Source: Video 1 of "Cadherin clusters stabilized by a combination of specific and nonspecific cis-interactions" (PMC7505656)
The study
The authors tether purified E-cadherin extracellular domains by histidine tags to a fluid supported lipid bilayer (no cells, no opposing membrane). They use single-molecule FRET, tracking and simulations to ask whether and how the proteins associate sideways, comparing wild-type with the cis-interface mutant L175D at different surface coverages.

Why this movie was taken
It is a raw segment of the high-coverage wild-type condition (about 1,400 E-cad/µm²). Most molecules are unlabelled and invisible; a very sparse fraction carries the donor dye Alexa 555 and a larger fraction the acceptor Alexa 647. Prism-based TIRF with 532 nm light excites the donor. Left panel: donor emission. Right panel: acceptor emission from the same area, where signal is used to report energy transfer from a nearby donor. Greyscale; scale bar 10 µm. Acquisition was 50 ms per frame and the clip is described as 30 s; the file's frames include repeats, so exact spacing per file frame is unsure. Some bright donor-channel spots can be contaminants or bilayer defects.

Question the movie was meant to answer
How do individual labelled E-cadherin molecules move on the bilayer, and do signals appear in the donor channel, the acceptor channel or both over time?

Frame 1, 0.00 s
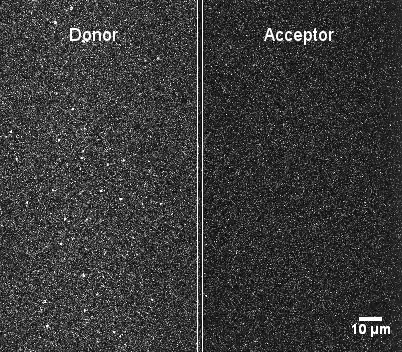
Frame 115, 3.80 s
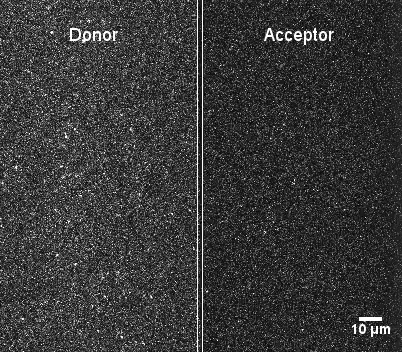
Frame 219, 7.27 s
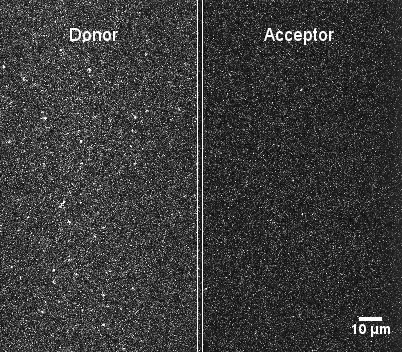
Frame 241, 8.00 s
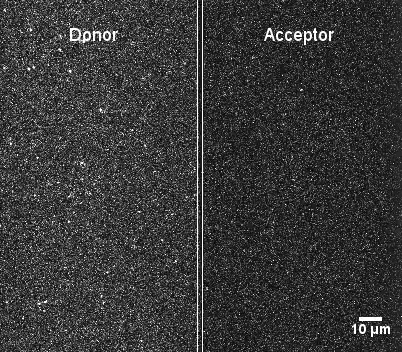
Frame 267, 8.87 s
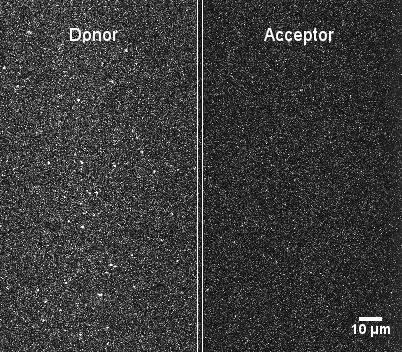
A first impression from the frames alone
One mobile object carries donor and acceptor signal together for the whole 30 s. Seen: a donor and an acceptor signal drift along the same path of several micrometres and are still superimposed at the end, with the acceptor at times lost in noise. Typical donors leave only about 6% as much signal in the acceptor channel, and this object shows far more. Its movement argues against a pinned contaminant. Known: Alexa 555 passes energy to Alexa 647 only over a few nanometres, while average neighbours here are about 27 nm apart. Weak cis contacts should open often, so a lasting signal is surprising. Inference: the labels probably sit in one slow assembly held by many contacts, where single bonds can open without the members separating. A mobile lipid or protein aggregate emitting in both channels is the main alternative, and 30 s without bleaching favours several dyes or an aggregate over one pair.

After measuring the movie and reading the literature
A two-colour cadherin spot drifting for thirty seconds
One slowly wandering spot on the membrane glows in both the donor and acceptor channels for the whole 30 s clip (1 such object in 1 of 4 two-channel movies), but nothing here proves energy transfer, and it could be either a small stable aggregate or a lasting cadherin cluster.

The decisive tests are missing: no acceptor bleaching, and no donor-only, acceptor-only or protein-free movie. What follows establishes an object, not its cause.

The object is real. In 1 of 4 two-channel movies, in the lower half of the field just right of centre, one donor spot and one acceptor spot wander together for all 30 s. Tracked independently, they are found in 45 and 43 of 45 blocks. Their one-second displacements correlate at 0.95-0.96 over a 3.6 by 2.9 µm excursion, and after local registration they lie about 0.17 µm apart. Shifting the registration by 10 px leaves no moving correlated pair. Immobile spots exclude drift. The acceptor/donor ratio, 0.56, exceeds the roughly 0.1 of most mobile donors.

It diffuses at about 0.13 µm2/s, like the paper's slow component. By the authors' friction rule that means about 15 lipid anchors, so a slow small assembly is a fair reading. That reversible cis contacts hold it is untested. Its donor is not obviously dimmed, and donor and acceptor do not trade off from frame to frame, although that test is noisy and had no positive control. An acceptor dip near 15-18 s came without evident donor gain. The authors describe co-localised signal as rare. It is not bright, which speaks against a large multi-donor aggregate.

The other movies do not settle it. None of the 3 holds a mobile two-colour object for 30 s. Each holds one slower, shorter candidate above bleed-through, one of them doubtful; the one at about 0.2 E-cad/µm2, where clusters are not expected, favours pre-formed labelled complexes but is a single event. Four candidates in this movie against one in each other movie, with unequal acceptor loading, cannot show a wild-type excess or its absence.

The paper partly contains the finding: Figure 1-supplement 5 plots a knot of tracks at this position without comment. High-FRET dwells reach 1 in 1,000 by about 2.7 s, and first- and last-frame tracks are excluded from dwell analysis. The knot is drawn as many short tracks, so frame-wise linking may fragment long associations; this is an inference from one object.

I rate a stable small aggregate or multiply labelled complex at 45%, a lasting cis-cluster at 35%, a non-protein contaminant at 15%. The nearest opened papers are the source and the cadherin-23 study PMC10024700; neither follows one such object. Interest is modest.

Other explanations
1. Multivalent E-cad cis-cluster holding one donor and one acceptor (first reader): about 35%. For: D matches the paper's slow high-FRET component, 0.10 µm2/s, 31% of that population; a 15-mer has about 0.9% chance of an acceptor and there are about 41 donor peaks per frame, so at most about 0.4 such objects per field are expected (inference), and one is seen. Against: high-FRET dwell reaches 1 in 1,000 by about 2.7 s; energy transfer not shown; a two-colour mover exists at low coverage (n = 1).
2. Mobile non-protein contaminant or lipid aggregate emitting in both channels: about 15%. For: steady, no bleaching step; static spots in all movies include ratios up to 0.67-0.98. Against: contaminants described as donor-only and generally immobile.
3. Two objects in one slow bilayer patch or chance overlap: about 4%. Against: displacement correlation 0.95, separation about 0.17 µm.
4. Display, registration, bleed-through or drift artefact: about 1%.

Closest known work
PMC7505656 (opened): same data; reports long heterogeneous high-FRET dwells attributed to avidity and trapping in clusters, and filters aggregates. Same: slow, persistent associated state. Left as new: one donor-plus-acceptor object followed for 30 s, cause unknown.
PMC10024700 (passages opened): cadherin-23 clusters laterally by weak multivalent contacts; FRAP on vesicles 0.12-0.60 µm2/s. Same: slow clusters, similar D. Differs: ensemble, other cadherin, no single-object persistence.
PMC3520979 (search abstract only): peptide aggregation goes with slow diffusion on cells. Differs: peptide, cells, no two-colour test.
PMC10356854 (search abstract only): two-colour single-particle tracking of dimers; co-diffusion is an established readout. Thompson et al. 2019, the source of the friction method, was not found in the searches and was not read.

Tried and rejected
Whole-field registration (+1,+1) left an apparent 1 px offset; tile-wise affine registration reduced it. Bleed-through: rejected for this object, but it explains most co-moving pairs in movies 2 and 3 (ratios 0.11-0.23). Anticorrelation: not found, but the test lacks power. Wild-type-specific excess of two-colour objects: 4 candidates (3 convincing, ratios 0.41-0.59) against 1, 1 and 1 in a half-size field; too few to claim, and acceptor loading differs five-fold between conditions. A second low-coverage two-colour object (ratio 0.78) is confined, D 0.001, and was not counted as moving. Movie 4 uses an assumed pixel size. Analyses used every second file frame, 8-bit compressed video and post hoc thresholds. The 15-18 s acceptor dip was not formally tested. I earlier wrote that pre-formed complexes must exist at low coverage; one event does not carry that, and it is withdrawn.

